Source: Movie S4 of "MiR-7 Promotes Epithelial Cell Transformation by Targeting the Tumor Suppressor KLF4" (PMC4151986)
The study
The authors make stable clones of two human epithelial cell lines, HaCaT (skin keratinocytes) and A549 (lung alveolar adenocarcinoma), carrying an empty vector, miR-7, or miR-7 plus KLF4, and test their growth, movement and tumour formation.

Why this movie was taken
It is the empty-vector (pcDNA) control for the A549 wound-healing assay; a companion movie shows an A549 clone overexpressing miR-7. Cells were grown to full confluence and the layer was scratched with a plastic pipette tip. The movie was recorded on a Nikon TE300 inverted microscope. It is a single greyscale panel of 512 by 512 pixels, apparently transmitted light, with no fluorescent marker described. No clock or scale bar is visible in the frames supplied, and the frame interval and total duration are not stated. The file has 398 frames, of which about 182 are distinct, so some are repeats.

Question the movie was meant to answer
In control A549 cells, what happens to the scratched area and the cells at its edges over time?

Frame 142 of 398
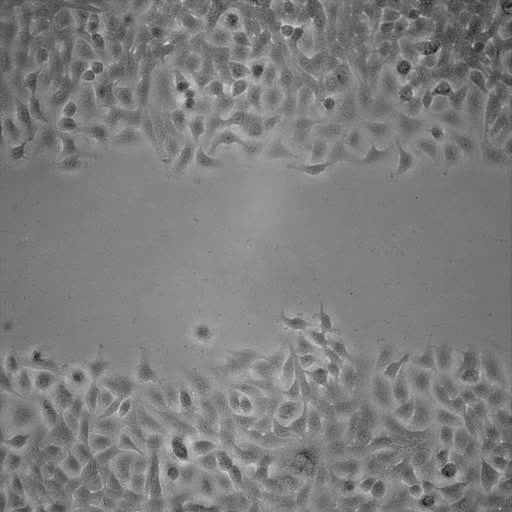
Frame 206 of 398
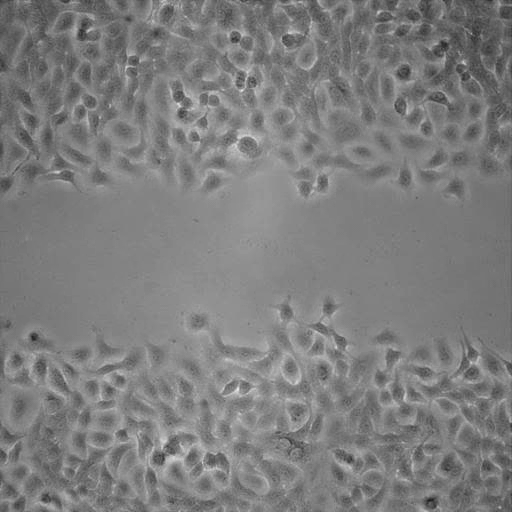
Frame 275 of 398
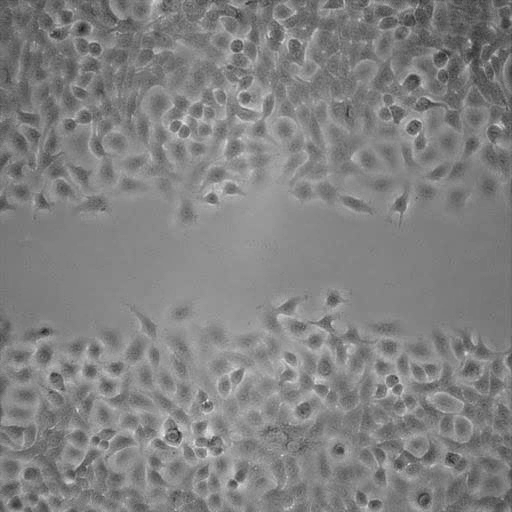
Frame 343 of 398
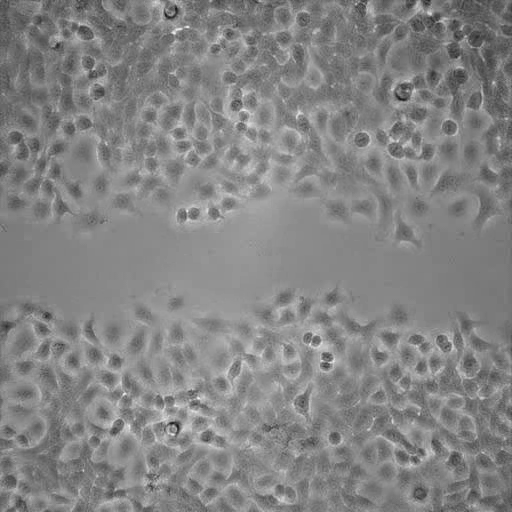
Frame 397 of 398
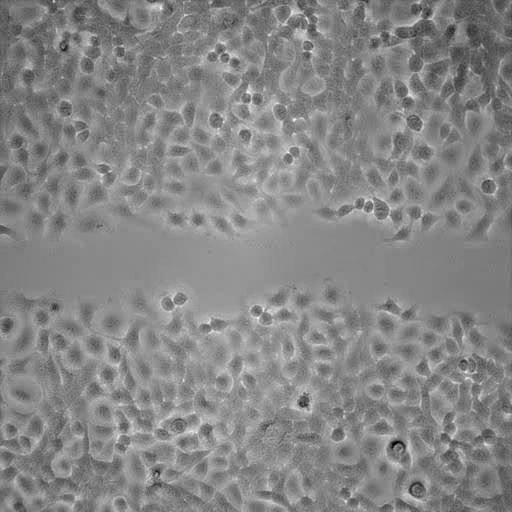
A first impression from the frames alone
The cell that probably dies by apoptosis had been nearly stationary and undivided for most of the movie. Seen: a large, bright-outlined cell is recognisable in almost every sampled frame from about 114. It stays almost in place while the front moves ahead, turns tapered or triangular by about 306-317, and is a dark, lobed, granular body at 397. Neighbours divide over this period, but no division of this cell is seen. Established: apoptotic cells contract and bleb, and stressed or arrested cells can fail to migrate or divide for a long time before dying. Inference: the death may end a long abnormal state (arrest, stretching by a sheet moving away, or damage) and need not be a sudden event in a healthy follower. The earlier notes reported only the final collapse. Cell identity rests on near-constant position across frames about 11 apart.

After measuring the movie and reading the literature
Cell dies after long slow, undivided stay
One lung cancer cell behind a closing scratch was followed to an abrupt, apoptosis-like collapse after a long stay with little movement and no seen division, but a neighbour that moved just as little divided normally, so stillness alone does not mark a doomed cell.

The decisive test, whether slow followers die more often than fast ones, could not be completed: dark-spot detection also catches mitoses and debris, and many fates are unreadable in the flat layer. What follows concerns one cell in one movie.

That cell is real and continuous. In every distinct image from 111 onward it is recognisable, with match scores of at least 0.86 through frame 389. No division is seen over 66 intervals. At 390-393 it pulls in to a bright-edged polygon and at 394 it is a dark, lobed, granular body. The form is apoptosis-like; only one time point shows the corpse and there is no marker.

"Nearly stationary" should read "slow". From 124 to 389 it moved 19 px, about a cell width, against medians of 25 px nearby and 31 px in its row; 16% of row seeds moved as little. It lagged early, sliding sideways, and later advanced at or near the pace of its row. Drift is at most 1 px.

Whether it was abnormal is open. The movie has no clock, but gap closure matches the paper's 24 and 48 h controls, implying about 30 minutes per image and at least about 33 h undivided; sparse A549 controls double in 19 h. However, a dark granular neighbour moved 19.7 px while the target moved 19.4 px over the same frames, stayed undivided for 50 intervals, about 25 h, and then divided. A second, more mobile neighbour did the same. So 2 of 2 neighbours with readable long histories cycled slowly and then divided. Neither matched the target's full undivided span. A third, even slower neighbour fades from view, and a fourth ends two-lobed, probably dividing but perhaps fragmenting. I withdraw an earlier claim that two neighbours survived undivided to the end. The target was compact and tapered from about 325, some 8-9 h before collapse, which favours a gradual lead-in.

Other deaths occur: a second cell here fragmented near frame 342, and one granular collapse appears late in the miR-7 movie.

The paper uses this movie only for closure. It reports falling control A549 numbers after confluence, with p27 rising, making slow cycling and some loss expected. The nearest known result is a large untreated breast-cancer tracking study in which cells died after long undivided lives; spontaneous quiescence and death are known in A549. What remains new is one example behind a scratch edge. The observation stands; arrest, damage and stretching are untested, and stillness is not shown to foretell death.

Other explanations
1) A long abnormal state (arrest, damage, senescence) ending in death: about 32%. For: about 33 h undivided (inferred) against a 19 h doubling in sparse A549 controls; tapered shape about 8-9 h before collapse; no confirmed survivor undivided as long. Against: 2 of 2 neighbours with readable long histories went at least about 25 h undivided and then divided, so slow cycling is normal here.
2) Failed entry into mitosis: about 8%. For: bright-edged retraction at 390-393; another dying cell near (157,471) rounds at 338 before fragmenting at 342. Against: no smooth round stage or plate in the target; sampling could miss it.
3) Different cells in turn, or a missed division: about 2%; image-by-image continuity from 111 argues against both.
4) Stretching by the departing sheet: a possible cause within 1, not tested mechanically; the lag was early, and motion was near its neighbours' before death.

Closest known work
Nearest: PMC13624361 (opened, passages): untreated MDA-MB-468, 4,000 initial cells over 72 h; 238 died without dividing, lifetimes fitted by components of mean 16.1 and 39.5 h; 39 survived undivided. Same: death after a long undivided life without treatment. Left as new: one A549 example behind a scratch edge, with its movement history.
PMC11876327 (opened, passages): A549 reporters show spontaneous p21-dependent quiescence and spontaneous death, more death when p21 is lost, not tied to one phase. Differs: no wound; suggests quiescence protects, opposite to the first reader's link.
PMC6039982 (opened, passages): A549 pedigrees, 19 h control doubling, label-free apoptosis-like criteria. Differs: toxin, short control film.
PMC5029634 (opened, passages): cisplatin-treated cells mostly die in interphase. Differs: drug, line.
PMC5364389 (listing only): natural S-phase damage and p21 quiescence.

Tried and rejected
My own earlier claim that (304,368) stayed undivided and alive to the end is withdrawn: the template had slid off, and image-by-image viewing shows the cell beside it, most likely the same one, dividing at 342-346. My claim that (310,423) survived undivided is also withdrawn: contrast is lost.
Identity swap: rejected.
Drift: first estimate contaminated by cells entering the region; narrow strip at most 1 px.
Outline area: fits fail at 124 and 295 and leak around 218-274; only 145-192 and 325-393 used.
Dark spots as death detector: also picks floaters, mitoses, debris; no death rate claimed.
Fate by template: seeds overlap and jump; no fate rate claimed.

